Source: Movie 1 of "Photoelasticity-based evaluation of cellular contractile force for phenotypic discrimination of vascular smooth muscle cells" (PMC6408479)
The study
The authors image living vascular smooth muscle cells, grown from porcine aorta, with a birefringence microscope. They measure optical retardation (the lag between slow and fast light rays crossing the sample) and ask whether it can serve as a label-free readout of a cell's contractile force and phenotype.

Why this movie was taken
It is the control (plain DMEM medium) for companion movies in which drugs that stimulate or inhibit actomyosin contraction are added. A single cell on a fibronectin-coated glass-bottom dish is shown in one panel. There is no fluorescent marker: colour codes the amount of retardation, presumably from dark blue (low) to red and white (high); the movie itself has no colour key. Images were taken every 10 min for 50 min (6 frames); the bar at the top fills in red from 0 to 50 min. The white scale bar is probably 30 µm, as in the matching figure, but this is not stated for the movie.

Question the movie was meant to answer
How do the level and spatial distribution of retardation in a cell behave over 50 min without a contraction-altering drug?

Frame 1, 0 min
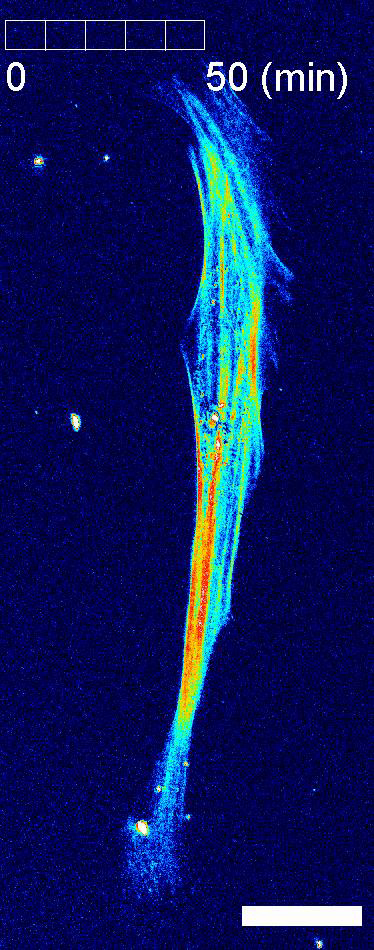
This vascular smooth muscle cell pulls on its fibronectin substrate through stress fibres, bundles of actin and myosin II anchored at their ends by integrin-based focal adhesions. Phosphorylation of the myosin light chain, set by the balance of kinases and phosphatase, keeps these bundles under tension even at rest. Aligned filaments are birefringent, so retardation reports how much ordered material light crosses. The study asks whether it also tracks contractile force, although bundle thickness, packing and filament alignment contribute too. Here, in plain medium, the cell supplies the baseline for the drug movies.

The cell is spread, strongly polarised and probably under steady tension. Its fibres run nearly parallel to the long axis, and its flanks curve inward between pointed tips, as expected where contractile edge bundles pull between adhesions. Retardation peaks where fibres converge into the narrow shaft on one side of the granular mid-region, probably the nucleus and surrounding organelles. Toward the other end the fibres separate into distinct, weaker bundles and splay into faint tips. Both ends have low retardation, consistent with thin lamella and sparser or less ordered actin. The compact, very strong spots are probably granules or debris rather than contractile structures. One frame cannot separate greater tension from denser packing in the shaft.

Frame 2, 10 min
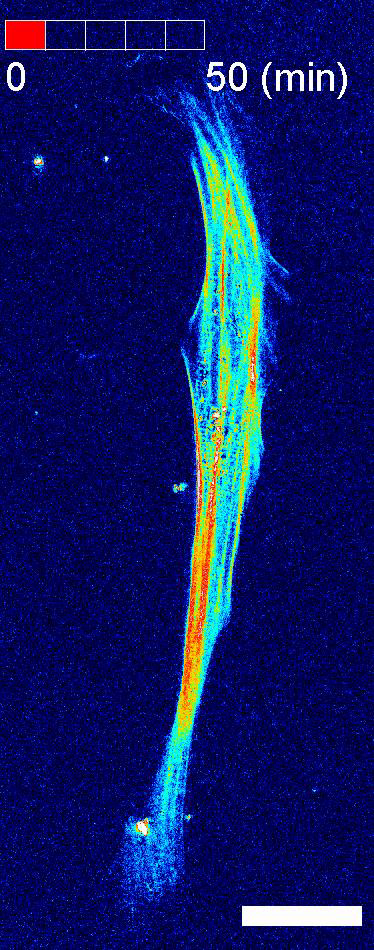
Even without a drug, the cell keeps remodelling: its stress fibres become more birefringent along nearly the whole length, while the broad end draws in its thin lamella and the opposite end spreads. At 0 min a faint veil flared beyond the outer fibres of the broad end; by 10 min most of it is gone, the splayed fibres lie closer together, and the end is narrower. Faint strands remain beyond the tip, and one side projection has thinned to a sharp spike, probably a retraction fibre still held by an adhesion.

Retardation rises along the central fibre and the flank bundles of this half, and also in the shaft, whose width and form hardly change. In the broad end, gathering the fibres together would put more aligned actin in the light path; in the shaft this explains less, so added or better-aligned filaments, greater tension, a response to the medium change or a small focus change are all possible. Greater force is therefore not established. At the opposite end the faint fan fills out sideways and its tip reaches a few micrometres farther, probably by lamella extension, so the retraction is local and the whole cell has not contracted.

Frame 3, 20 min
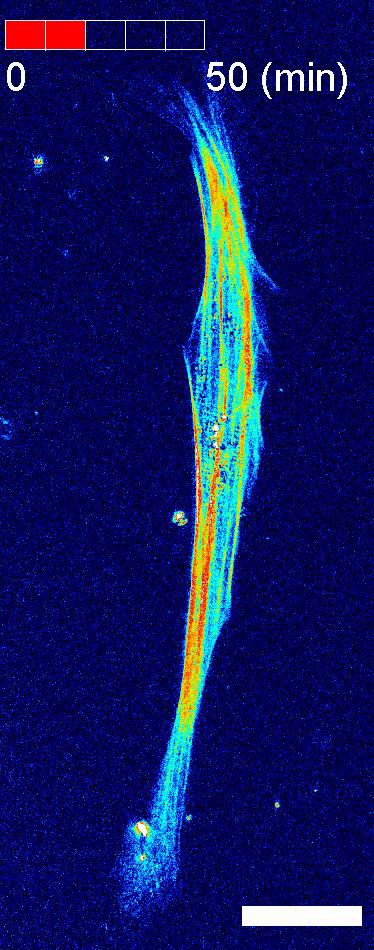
The broad end keeps compacting sideways while its tip stays anchored, so its stress fibres merge into a tighter array. Bundles that were separate at 10 min now form a nearly continuous band of high retardation near the tip. The flank bundle shifts inward by about 2 µm, if the bar is 30 µm; it strengthens toward the tip but already weakens beside the mid-region. The strands beyond the tip remain extended. This end is therefore narrowing without obvious lengthwise shortening, as expected if side attachments yield while end adhesions hold. In other cells, thin actin arcs fuse sideways into thicker bundles that pull harder (PMC4714978), but crowding of aligned actin could produce much of the added retardation here without extra force.

The side spike's end has shifted and lies closer to the cell, the fainter projection beside it has gone, and farther along the same flank a weak, pointed strip is left outside the inward-moving bundle, probably thin cytoplasm still held by adhesions. The shaft loses part of its rise at 10 min, most clearly in its far part. The opposite fan fills in further and its tip advances a few micrometres more, while the bright mid-region granules start to move toward the shaft, by 3–4 µm. Gain and loss of retardation thus already coexist in one undrugged cell.

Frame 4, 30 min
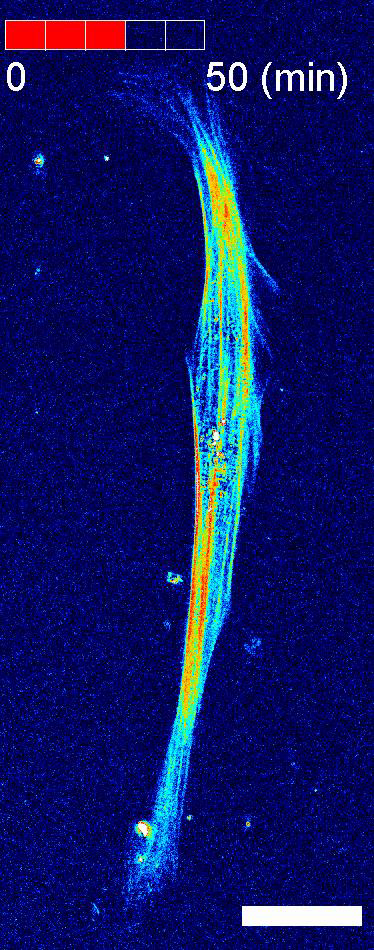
The cell is now redistributing its edge at both ends, while the earlier rise in retardation levels off and partly reverses. Beyond the compacted tip, a faint fan of strands now sweeps to one side, probably new thin lamella driven by actin polymerisation, although some strands were already there. At the opposite end, which had been spreading, the thin veil draws in and leaves a narrower, more clearly striated tail whose tip has backed up by about 4 µm, if the bar is 30 µm. Retraction has therefore replaced extension at that end.

The flank bundle beside the mid-region keeps shifting slightly inward, yet its retardation falls further, and the shaft weakens clearly, most of all in its far part, where the strongest zone shrinks without any change in the shaft's width. These bundles may be relaxing, losing filaments or becoming less ordered; slight defocus could also contribute. The strip outside the flank bundle loses its sharp tip, probably as an adhesion weakens, while the side spike holds. Granules in the mid-region move about 2 µm further toward the shaft. Unstimulated retardation can thus fall as well as rise locally, without collapse of the main bundles.

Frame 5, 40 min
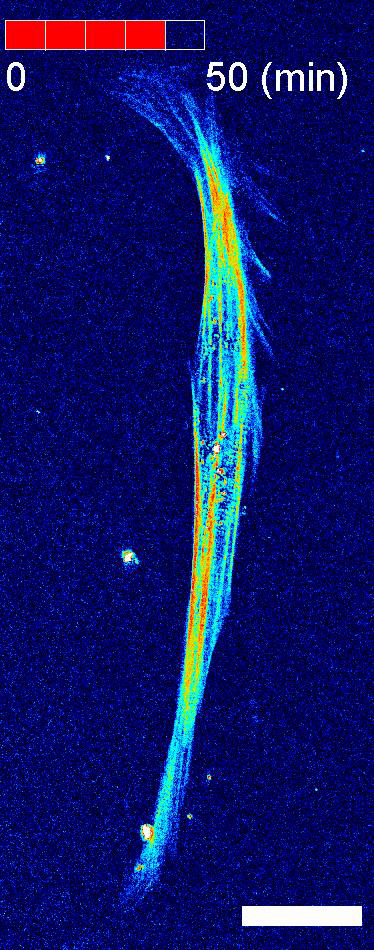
The cell is now spreading at its broad end while the opposite end narrows into a tail. The fan beyond the broad end has become distinct, curved strands continuous with the main bundles, and faint new projections reach out from the flank that earlier drew in. Actin polymerisation probably extends this thin edge, and new adhesions may let filaments align into bundles, which would raise retardation without greater whole-cell force. This strengthens the case for new lamella at 30 min. The older side spike has shortened slightly, so extension and withdrawal coexist on one flank.

At the opposite end the striated veil gathers into a slimmer bundle, about 7 µm wide if the bar is 30 µm, while its faint tip reaches about as far along the cell's axis as before, suggesting that side attachments yield before the end adhesions. Granules in the mid-region drift almost 3 µm further toward this tail. The front-rear asymmetry resembles early migration, but the cell has not clearly moved. Retardation stays high in the broad-end core but falls further in the shaft and in the flank bundle beside the mid-region, both at their weakest so far. The shaft keeps its shape, so it is probably losing order, filaments or tension without coming apart; the two halves of the cell now change independently.

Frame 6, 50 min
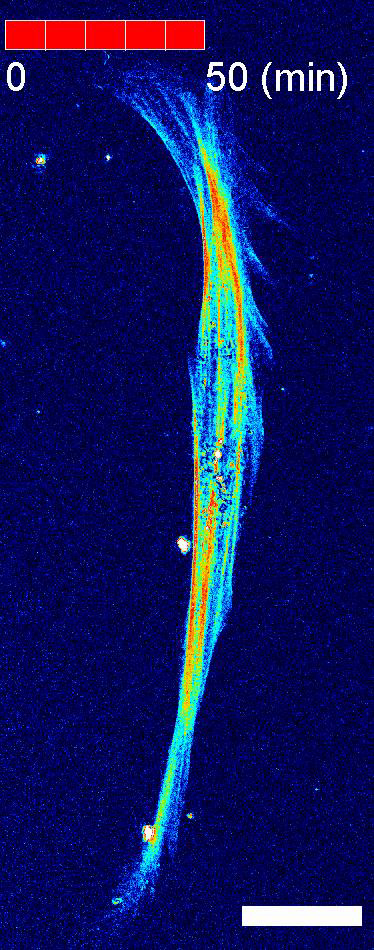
The cell is reinforcing the fan it spread at its broad end. The outermost strand now runs as a stronger, nearly continuous concave arc into the bundle along that flank, as expected of an actin bundle under tension between adhesions. Retardation rises sharply in the flank bundle the arc joins, which probably receives the arc's filaments, and also in the central band, although the band barely narrows. Sideways crowding alone therefore explains the band's rise poorly; added or better-aligned filaments, greater tension, or a small focus change remain possible.

On the opposite flank, the old side spike blurs into a broader, fainter projection while thin edge beside it strengthens, so protrusions there are still turning over. The bundle along that flank beside the mid-region, and the shaft, regain a little retardation but stay well below their levels at 10 min. The tail stays slim and its core becomes more birefringent, while its faint tip splays and reaches about 4 µm farther out, if the bar is 30 µm. That weakens my comparison with a migrating cell's rear, since this end may also be extending.

Over 50 min without drug, the shaft and overall polarity persist while retardation rises and falls locally. Drug effects must be judged against this drift, and force itself was not measured here.

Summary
This vascular smooth muscle cell probably holds itself under tension by pulling on fibronectin adhesions through actomyosin stress fibres, whose aligned filaments make it birefringent. Over 50 min it kept its long axis and main bundles but remodelled its edges. From 0 to 20 min the broad end lost its side veil and its separate fibres gathered into a compact, more birefringent band, probably through local contraction and loosening of side attachments, while the opposite end spread its faint fan. At 30 min faint strands swept from the broad tip, and by 40–50 min they formed a distinct fan whose outer strand strengthened into a concave arc joining the bundle on that flank. New projections appeared along the opposite flank at 40 min. The other end reversed at 30 min and slimmed into a tail, whose tip splayed and advanced again at 50 min. The shaft strengthened at 10 min, weakened until 40 min and regained little by 50 min, while the broad end kept its gain.

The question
The movie answers it partly. Without drug, retardation keeps a stable overall pattern: high along the main fibre bundles and low in thin edges in every frame. Its average over the cell, read from the colours as a relative level, stays within about 3–4% of its mean and shows no steady trend, peaking at 10–20 min and lowest at 40 min. The cell's visible footprint varies more, falling by about a fifth from 10 to 40 min before partly recovering. Local levels drift: the broad end rises from 0 to 20 min and stays up, whereas the shaft and the flank bundle beside the mid-region peak at 10 min, fall until 40 min and recover only partly. Read the same way, the companion cell given calyculin A, a phosphatase inhibitor expected to promote contraction, rises by about 30% over its 50 min, and the one given Y-27632, a Rho-kinase inhibitor, falls by about 13%; both changes exceed this control's swing. The movies show one cell each, without a colour key or force measurement, so this fits a link to contractility but cannot test whether retardation reports contractile force.

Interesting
1. Strong retardation shifts from the shaft toward the broad end (0 versus 50 min). The cell may be redistributing tension or filaments between connected bundles. The shift is clear, its cause uncertain; the shaft's width hardly changes, so its fall is not simple spreading of fibres. Combine traction force microscopy with retardation and LifeAct imaging, checking focus.

2. The bright mid-region granules move about 10 µm toward the tail between 10 and 50 min, if the bar is 30 µm, in steps of about 2–4 µm per 10 min, while the main bundles stay in place. The nucleus and its surrounding organelles may be repositioning, perhaps through microtubule motors or actin flow. Movement is clear, nuclear involvement a guess. Label the nucleus and lysosomes, then perturb microtubules or myosin II.

3. Several oblique projections line one flank at 40–50 min, while the opposite edge of the fan forms a smooth arc. Adhesion may differ between flanks, or protrusion may be locally activated. The asymmetry is clear in this cell, its meaning unknown. Image paxillin and Rac activity, and repeat on patterned fibronectin.

